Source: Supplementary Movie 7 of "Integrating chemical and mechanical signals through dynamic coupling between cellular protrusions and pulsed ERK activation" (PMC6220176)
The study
The authors image living cultured human and mouse cancer cell lines carrying fluorescent reporters of Ras, PI3K, actin, adhesion and ERK, and ask how ERK activity over time relates to movements of the cell edge.

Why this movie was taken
Most films in the study show only the cell base or a single plane, so lattice light-sheet microscopy was used to see a whole cell in 3D, including its position relative to the substrate. One MCF7 (human breast cancer) cell is shown; no drug or added stimulus is stated. Green: ERKKTR-GFP, an ERK activity reporter that moves from nucleus to cytoplasm when ERK is activated and returns when activity falls. Red: PH-AKT-RFP, which binds PIP3, the membrane lipid made by PI3K. Two perspectives of the same cell are side by side; the left appears to be a side view with the substrate below, the right a tilted or top view (angles not stated). One volume every 30 s; printed clock 0:00 to 29:30 (min:s). Scale bar 10 µm.

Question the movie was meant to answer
How do the cell's edges move in 3D relative to the substrate, and does the distribution of the ERK reporter between nucleus and cytoplasm change during the film, or not?

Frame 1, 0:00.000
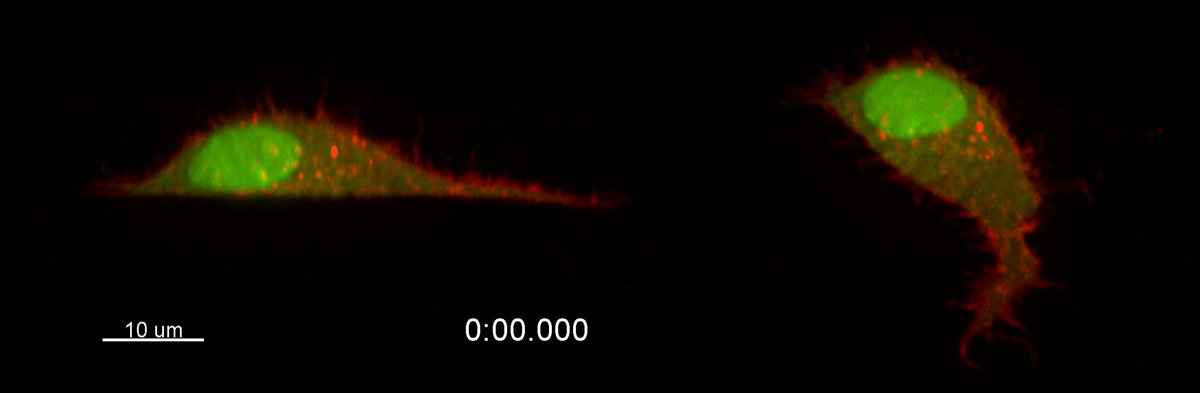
This MCF7 cell couples signalling to shape. Growth-factor receptors and Ras feed two branches: the Raf-MEK-ERK cascade, and PI3K, which makes PIP3 in the plasma membrane and can promote Rac-driven actin assembly at the cell edge. ERKKTR reads out the first branch, because active ERK phosphorylates it and shifts its balance toward export from the nucleus. PH-AKT reads out the second by binding PIP3. The film asks whether edge movements, seen in full height above the substrate, come with a change in ERK activity.

At the start ERK activity appears low, since ERKKTR is clearly concentrated in the nucleus and dimmer in the cytoplasm. The cell is adherent and elongated: a domed body, roughly 8 µm high, holds the nucleus near one end, and a long, thin extension lies along the substrate at the other. PH-AKT outlines the membrane and fine filopodia-like projections on the upper surface and extension, although thin structures rich in membrane can look bright without extra PIP3. The PH-AKT puncta beside the nucleus are probably endocytic vesicles. The extension ends in slender, curved processes, which could be exploring filopodia or retraction fibres; one frame cannot show whether it is advancing or withdrawing.

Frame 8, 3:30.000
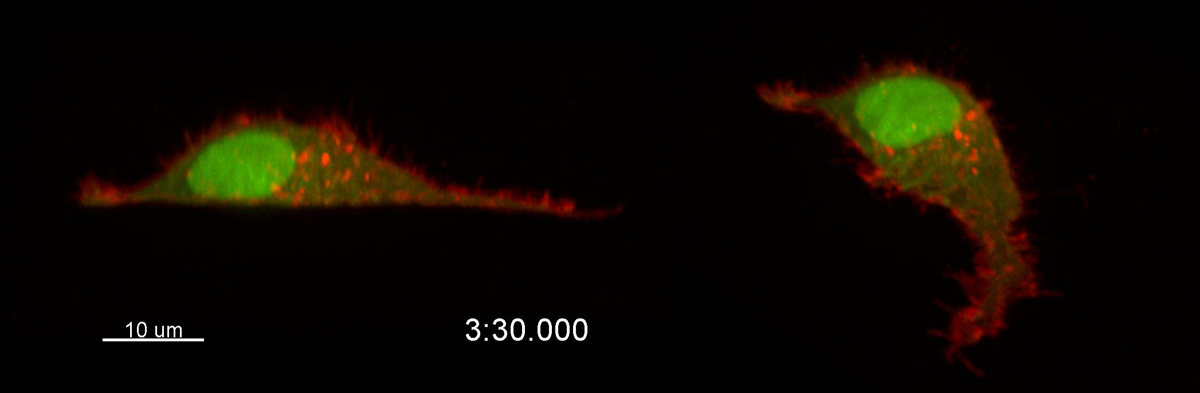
The cell is now protruding at both ends while ERK activity stays low. Beside the nucleus, the short end first sent out thin, filopodia-like projections; from about 2:00 these gave way to a thicker stalk whose tip lifts a few micrometres off the substrate, resembling a ruffle. The long extension spread briefly into a sheet near its tip, lost its curved processes, and became a crumpled edge with side projections, with little net change in reach. This rapid remodelling favours active protrusions over passive retraction fibres there.

Branched actin assembly, probably driven by Rac, could push the membrane out, and weak adhesion could let it fold upward. PH-AKT is brighter at both tips, consistent with local PIP3, but folded membrane would also concentrate it. ERKKTR remains strongly nuclear, so these movements proceed without a detectable rise in ERK activity. In other cells, the reporter takes minutes to relocate, so a very recent rise could still be hidden. PH-AKT puncta persist and shuffle beside the nucleus, as vesicles would.

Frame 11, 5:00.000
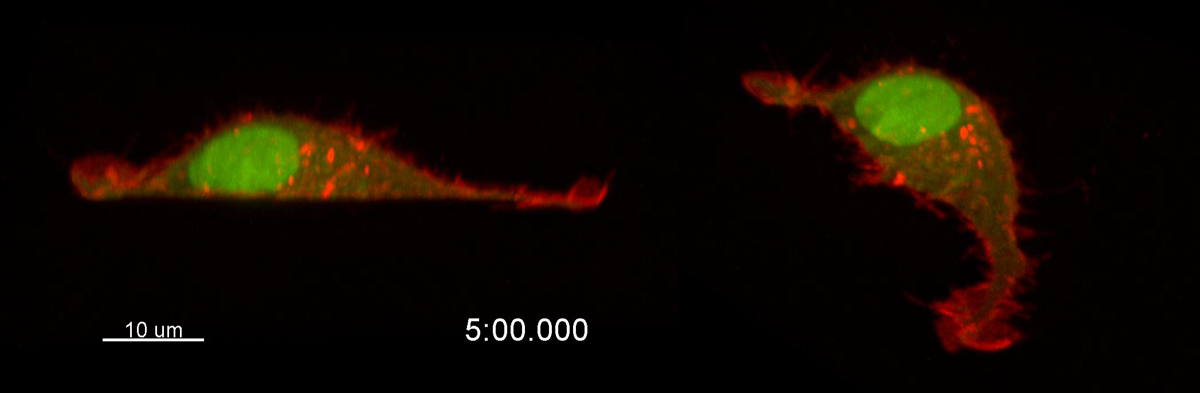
The cell now turns its spiky ends into broad, curling membrane sheets. At about 4:00 the long extension narrowed and lost its slender tip process; by 4:30 a sheet had formed there, and by 5:00 it had widened into a fan whose margin rises about 3 µm off the substrate. The short end went from upright spikes to a tall, frilly ruffle, then to a rounded lobe with a PH-AKT-rich rim. A smaller tuft of folds also grew on the body's flank beside the nucleus, largest at about 4:30, so protrusion is not confined to the two ends. The order from spikes to sheets suggests that branched actin, probably driven by Rac, filled in between filopodia, and that poorly anchored margins curled upward. Reach barely changed, so the growth went into lifted membrane more than advance.

PH-AKT is enriched in both sheets relative to the cell body, as local PI3K activity would produce, though rims seen edge-on also look brighter. The curved rims could be early macropinocytic cups, but no closure or uptake is visible. ERKKTR is still strongly nuclear three minutes after the first ruffle-like lifting, which weakens the idea that a lagging reporter hid a sustained, cell-wide ERK rise with it.

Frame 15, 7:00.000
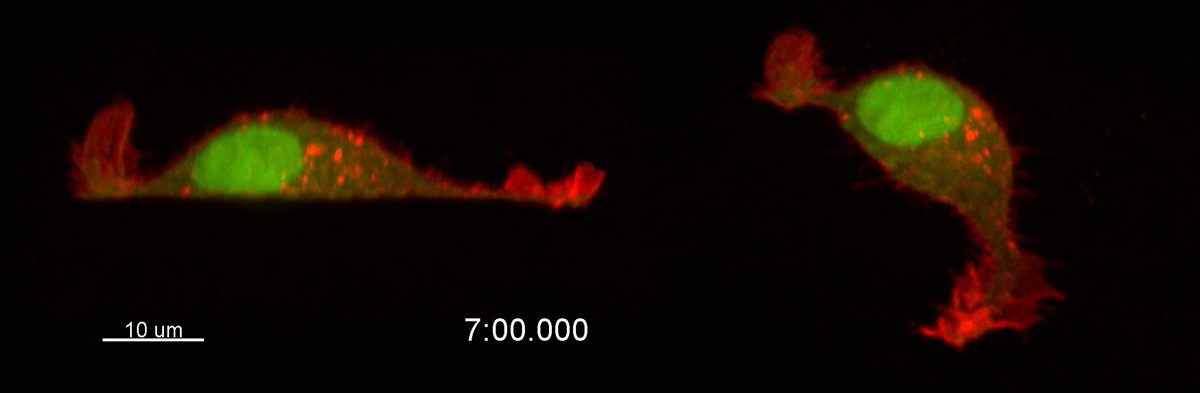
The cell is building larger membrane sheets at both ends, but they fold up and back instead of carrying the cell forward. At the short end, the lobe broadened into frills, then swung upright into a curved ruffle about 9 µm tall, roughly level with the top of the cell body. Its sharp rise after 6:30 probably combines actin-driven growth with tilting, since its outward reach shrank slightly.

The long extension folded its fan into a ridge by 5:30, raised a cup-like fold by 6:00, and crumpled it by 7:00. A broad new sheet meanwhile spread along the extension's outer side, suggesting that active protrusion sites shift within minutes. The cup's collapse could accompany macropinocytosis, but no new vesicle is clearly visible. PH-AKT is dimmer in the broad sheet than in the crumpled ridges, so stacked membrane probably adds to their brightness.

ERKKTR remains strongly nuclear, so this larger burst of ruffling also proceeds without a detectable cell-wide ERK rise.

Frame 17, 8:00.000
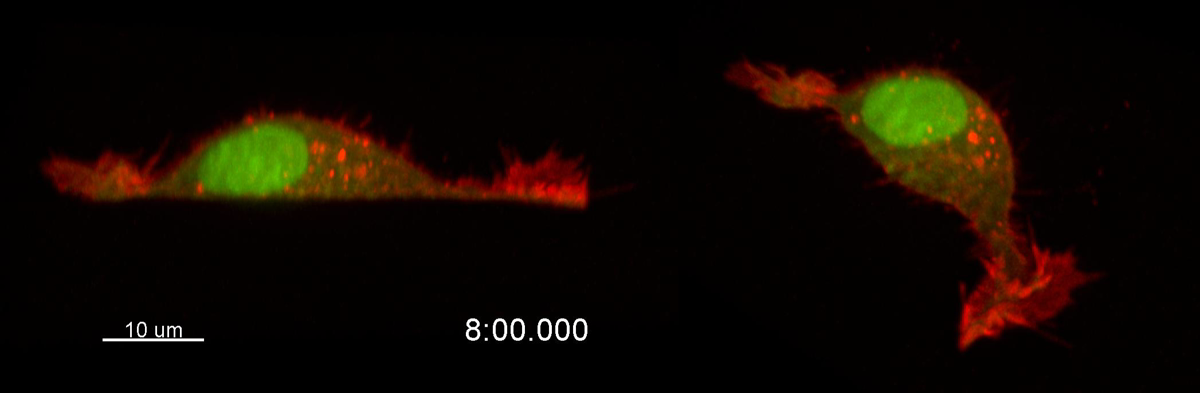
The cell is lowering one tall ruffle while enlarging the sheet at its other end, so membrane area is being redistributed rather than simply gained. At the short end, the upright ruffle buckled to about 6 µm by 7:30. By 8:00 it had flattened to roughly 4 µm, and a lobe reached about 3 µm farther outward with its tip still off the substrate. Loss of actin support or a change in tilt could collapse the ruffle, while renewed assembly and unfolding could both extend the lobe.

On the long extension, the outer sheet kept widening, and by 8:00 PH-AKT-rich ridges with spikes had risen near its base. The straight rib crossing the sheet at 7:30 may be an actin bundle or a fold that fed these ridges. The sheet's dimmer middle again suggests that folding adds to the ridges' brightness, alongside any local PIP3.

ERKKTR stays strongly nuclear, so this switch from upright to outward extension also lacks a detectable cell-wide ERK rise.

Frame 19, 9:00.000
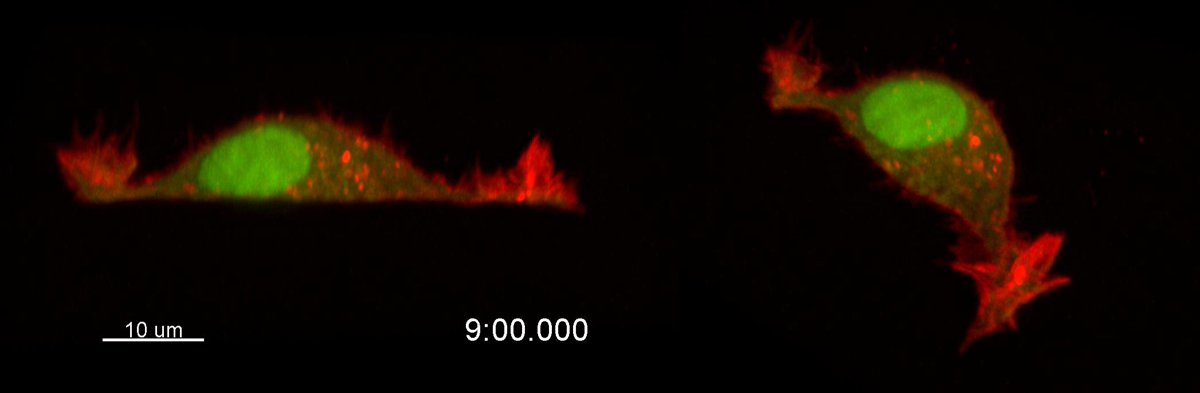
The cell keeps moving its protrusive activity around while its attachments hold. On the long extension, the outer sheet withdrew or folded by 8:30 as a rounded sheet opened on the opposite side. By 9:00 that sheet had shrunk to spikes and a faint web near the neck, and a PH-AKT-rich blade about 6 µm tall had risen on the outer side. Through this turnover the tapered tip barely moved, so it is probably held by adhesions while unanchored margins lift and fold.

The blade has bright margins, a dimmer middle and an intense spot at its base. Local PIP3 could drive its growth, but stacked membrane would look similar. A closing macropinocytic cup is possible, though no released vesicle is visible.

The short end's lobe swung back up to about 8 µm by 8:30, then became a spiky, cup-like frill, losing 1–2 µm of reach. Its outward extension was therefore transient. ERKKTR remains strongly nuclear, so no cell-wide ERK rise is detectable.

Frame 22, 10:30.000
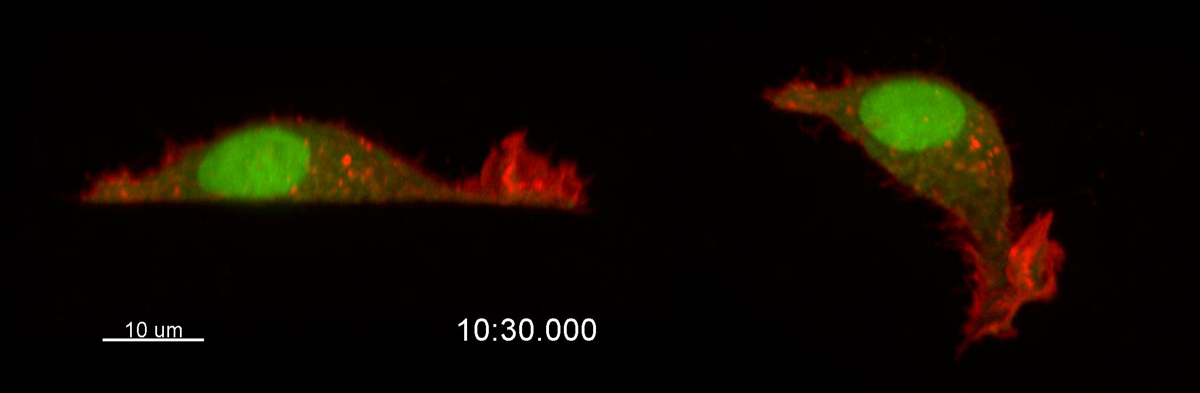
The cell is now winding down protrusion at its short end while the long extension keeps cycling between spread and folded membrane. By 9:30 the outer blade had given way to a broad, thin fan with two straight ribs, and a web had refilled between spikes on the opposite side. The ribs are probably actin bundles, with branched actin filling the sheet between them. By 10:00 the fan had apparently folded into an upright cup about 6 µm tall, which still surrounds a dim hollow at 10:30 while the opposite web has shrunk to spikes.

The blade's intense basal spot vanished as the dim fan opened, favouring stacked membrane as much of its brightness, though PIP3 could also have fallen. The cup might be macropinocytic, but no closure is visible.

The short end's frill dropped from about 8 µm to a low taper, losing roughly 2–3 µm of reach, as fading actin support would allow. ERKKTR remains strongly nuclear, so the ends change independently without a detectable cell-wide ERK shift.

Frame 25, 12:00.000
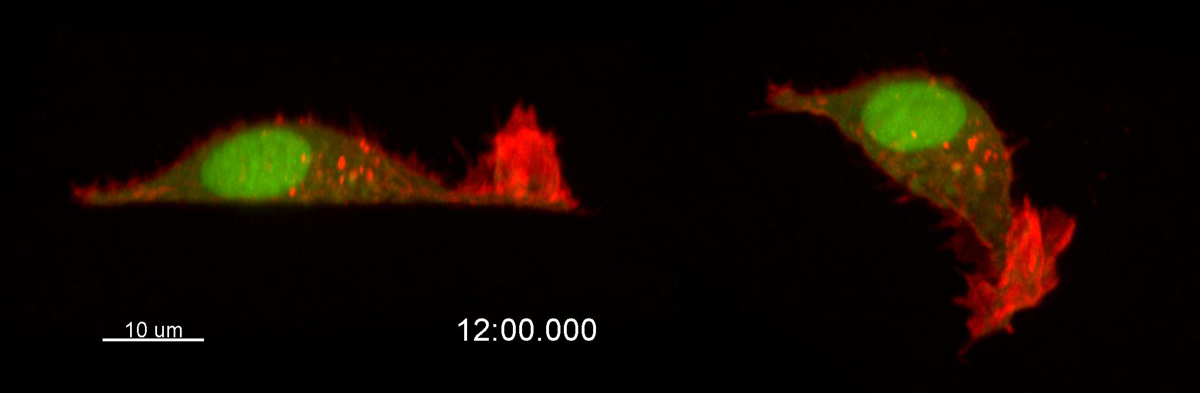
The cell is concentrating its ruffling on the long extension, where the membrane grows taller even though the extension's tip stays put. By 11:00 the cup had opened into an outward frill with several ridges. It then became a broad, ribbed sheet about 8 µm high at 11:30, and by 12:00 had gathered into a narrower, spiky ruffle about 10 µm tall, higher than the cell body. Actin assembly probably drove the spreading, with upward folding or tilting adding height. On the opposite side, a faint web has refilled near the neck.

PH-AKT is dimmer in the open sheet and brightens as it narrows, again pointing to stacked membrane, although a PIP3 rise could add to it. A small PH-AKT spot stays near the ruffle's base and could be a fold or a vesicle; no cup closure is visible.

The short end stays low, but its tip reached about 2 µm farther by 11:30 and then partly withdrew, so protrusion there has not stopped entirely. ERKKTR remains strongly nuclear, with no detectable cell-wide ERK rise.

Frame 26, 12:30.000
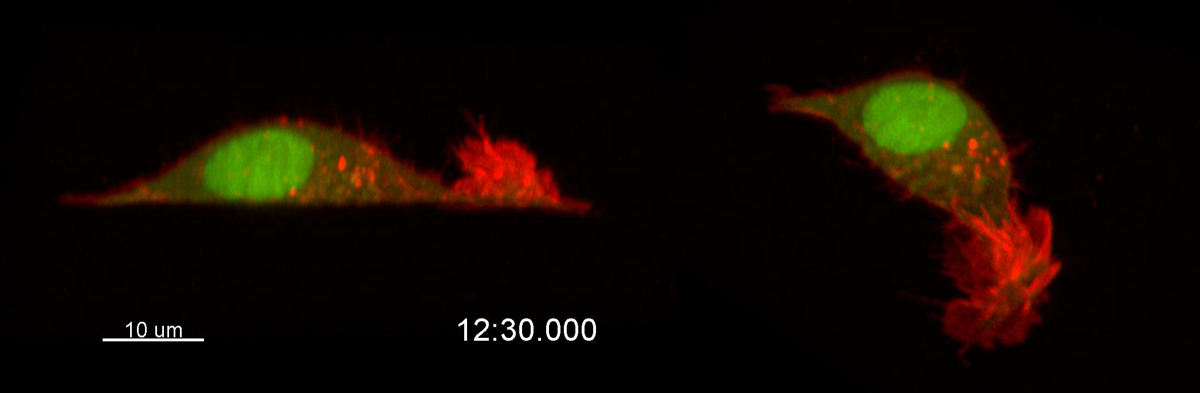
The cell is splitting its single tall ruffle into many smaller folds within 30 seconds. On the long extension, the ridge drops from about 10 to 7 µm, leaving a few filopodia-like spikes above it. It also spreads about 3 µm back toward the cell body and becomes a rosette of petal-like sheets. The web on the opposite side has widened into it, so membrane now extends on both sides of the neck. Collapse of the tall sheet probably supplied some of this membrane, with new branched actin assembly raising petals at several sites.

PH-AKT lines the petal margins and the creases between them, where local PIP3 and folded membrane cannot be separated. Some petals enclose hollows that could become macropinocytic cups, but none is seen to close. Both ends also reach about 1 µm farther as thin, low processes along the substrate, a small gain that may not last.

ERKKTR remains strongly nuclear, so this rearrangement comes with no detectable cell-wide ERK rise.

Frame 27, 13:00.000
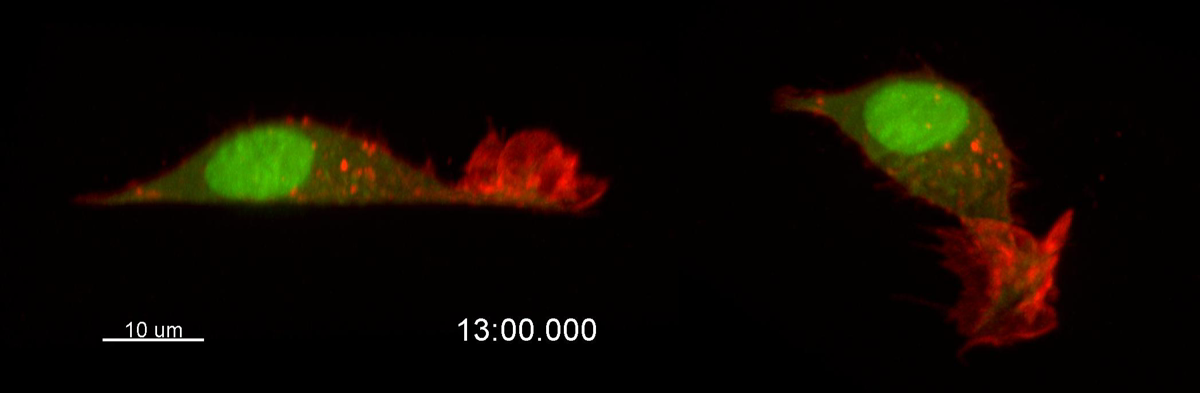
The cell is opening its crumpled petals into fewer, broader sheets, so the many small folds were short-lived. On the long extension, the rosette has become overlapping rounded sheets still about 7 µm tall, the largest with a smooth, thin rim. Branched actin pushing along a continuous margin would round and smooth a sheet like this, while unfolding of the petals could supply much of its membrane. At the tip, a new sheet reaches about 1 µm farther but curls 2–3 µm off the substrate, suggesting that its margin is not anchored.

PH-AKT looks dimmer over the whole cell in this frame, by about 16%, which is a change in display level. Measured against the cell body, typical PH-AKT brightness in the ruffle is unchanged, so opening the petals brought no detectable PIP3 loss. Within the ruffle, the open sheets are dimmer than their bases and edge-on folds, which again points to stacked membrane. The curved sheets could become macropinocytic cups, but none visibly closes.

The short end withdraws about 1–1.5 µm, cancelling its recent gain. ERKKTR remains strongly nuclear, with no detectable cell-wide ERK rise.

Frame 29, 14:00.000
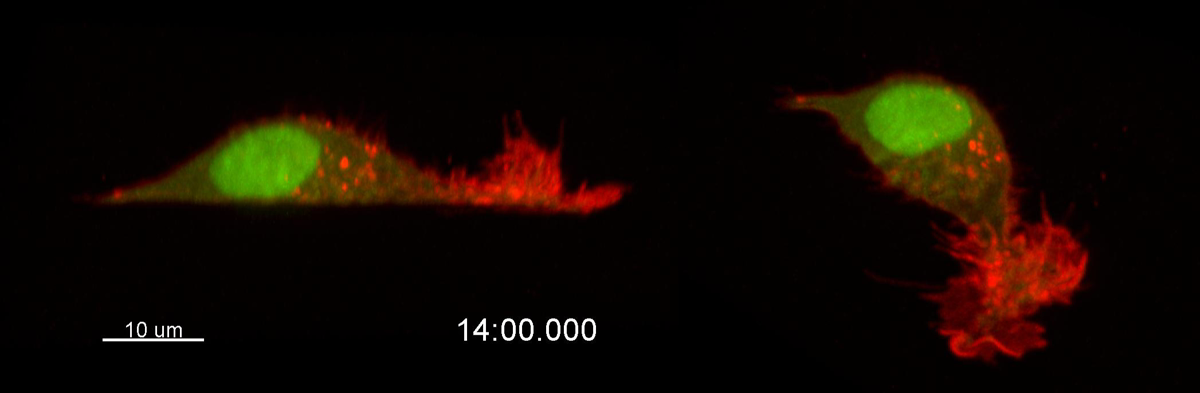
The cell is now extending low at the tip of its long extension while the tall ruffle behind it rises and breaks up. By 13:30 the overlapping sheets had narrowed into an upright blade about 10 µm tall; by 14:00 this had become a spiky mass roughly 6–7 µm high, with fine spikes reaching higher. Loss of branched actin between bundles could leave such spikes, though buckling could also expose them.

At the tip, the curled sheet first flattened with little change in reach, then extended about 2 µm farther, so its earlier lifting did not prevent advance. It probably gained brief support from the substrate while actin pushed its margin, but that margin is already curling up again. The PH-AKT-rich rim disappeared as the sheet flattened and returned with the curl, favouring folding as much of its brightness, although PIP3 could change too.

The short end thins without losing much reach. ERKKTR remains strongly nuclear, so neither change accompanies a detectable cell-wide ERK rise.

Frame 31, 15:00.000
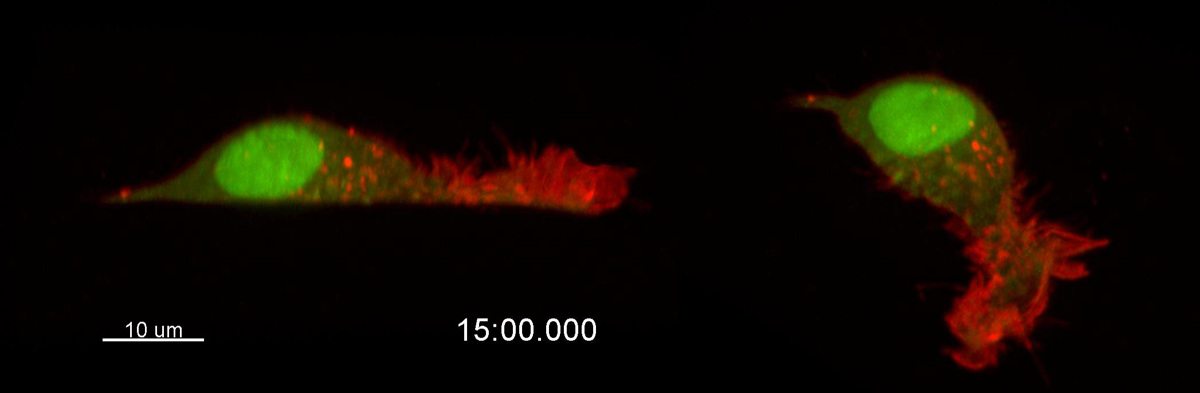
The cell turns its low advance at the tip into upright membrane, so the advance stalls. By 14:30 the curling margin had swung up into a fold about 6–7 µm tall, while its lower edge had drawn back. By 15:00 this fold had merged into a crumpled ruffle with a rounded lobe at its front, gaining less than 1 µm of reach. Weak anchorage probably lets actin-driven growth lift the membrane instead of carrying it forward.

On the outer side, the spiky mass opened by 14:30 into a smooth sheet reaching about 3 µm farther, then narrowed to pointed folds. PH-AKT was dim across the open sheet and bright along its folds, again favouring stacked membrane, though PIP3 may vary too. On the opposite side, a long filopodium-like process shortened and its end became kinked, suggesting it was retracting without firm tension.

The short end withdrew 1–2 µm, then held. ERKKTR remains strongly nuclear, with no detectable cell-wide ERK rise.

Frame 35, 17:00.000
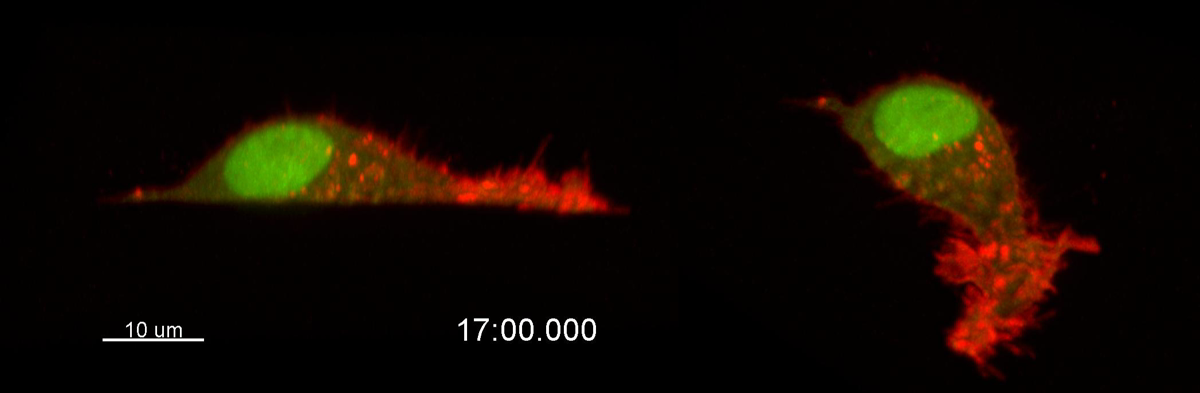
The cell folds down its tall membrane on the long extension and leaves compact, PH-AKT-rich bodies near the neck. The outer pointed folds became a curved blade by 15:30, then curled into a rounded loop by 16:00. At 16:30 a dense body about 2 µm across appeared at the neck, and by 17:00 several smaller ones lay there. They could be newly closed macropinosomes, since PH-AKT brightens on macropinosomes just after sealing in macrophages (PMC8355319), making this the best candidate for uptake so far. However, they look solid rather than hollow, and closure was not seen, so tightly crumpled membrane remains possible.

Protrusion continues at new sites: the tip ruffle spread sideways, then narrowed, and a new sheet opened on the opposite side of the neck by 17:00. Meanwhile the extension flattened to roughly 4 µm, apart from spikes, with little net advance.

The nucleus shifts a little under 1 µm toward the extension, and a PH-AKT-rich spot on the short end slides more than 1 µm the same way, while the short end's faint tip stays in place. Contractile pull on a still-anchored process could do this. ERKKTR remains strongly nuclear, about three times brighter there than in the cytoplasm, with no detectable cell-wide ERK rise.

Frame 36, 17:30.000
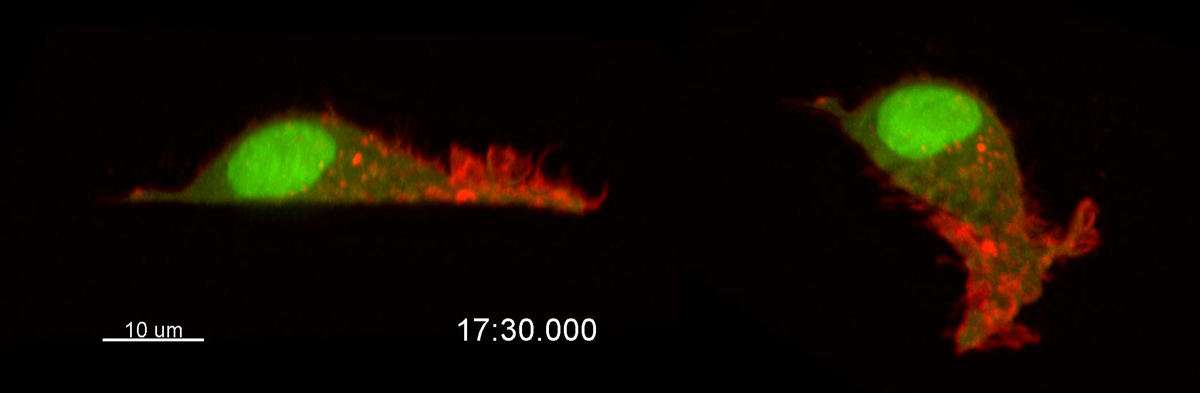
The cell is shifting its membrane between the two sides of the long extension again, opening one protrusion as another folds away. On the outer side, the finger-like process swings toward the cell body and widens into a paddle with PH-AKT-rich margins around dim hollows. Actin assembly along its edge probably opens it, though a folded sheet could simply be unfurling. On the opposite side, the new sheet withdraws about 3 µm to the neck, while curved folds rise to roughly 6 µm.

Of the compact PH-AKT bodies, one stays in place while its neighbours dim or disperse. Loss within 30 seconds weakens the case for uptake and suits unfolding membrane, although macropinosomes can also lose PIP3 quickly; the survivor could still be one.

The tip loses about 2 µm of reach as its slender process withdraws and its margin hooks upward. ERKKTR looks about 17% brighter in this frame, but nucleus and cytoplasm brighten in the same proportion, so this is a change in display level and not movement of the reporter. The nucleus stays about three times brighter than the cytoplasm, and no cell-wide ERK rise is detectable.

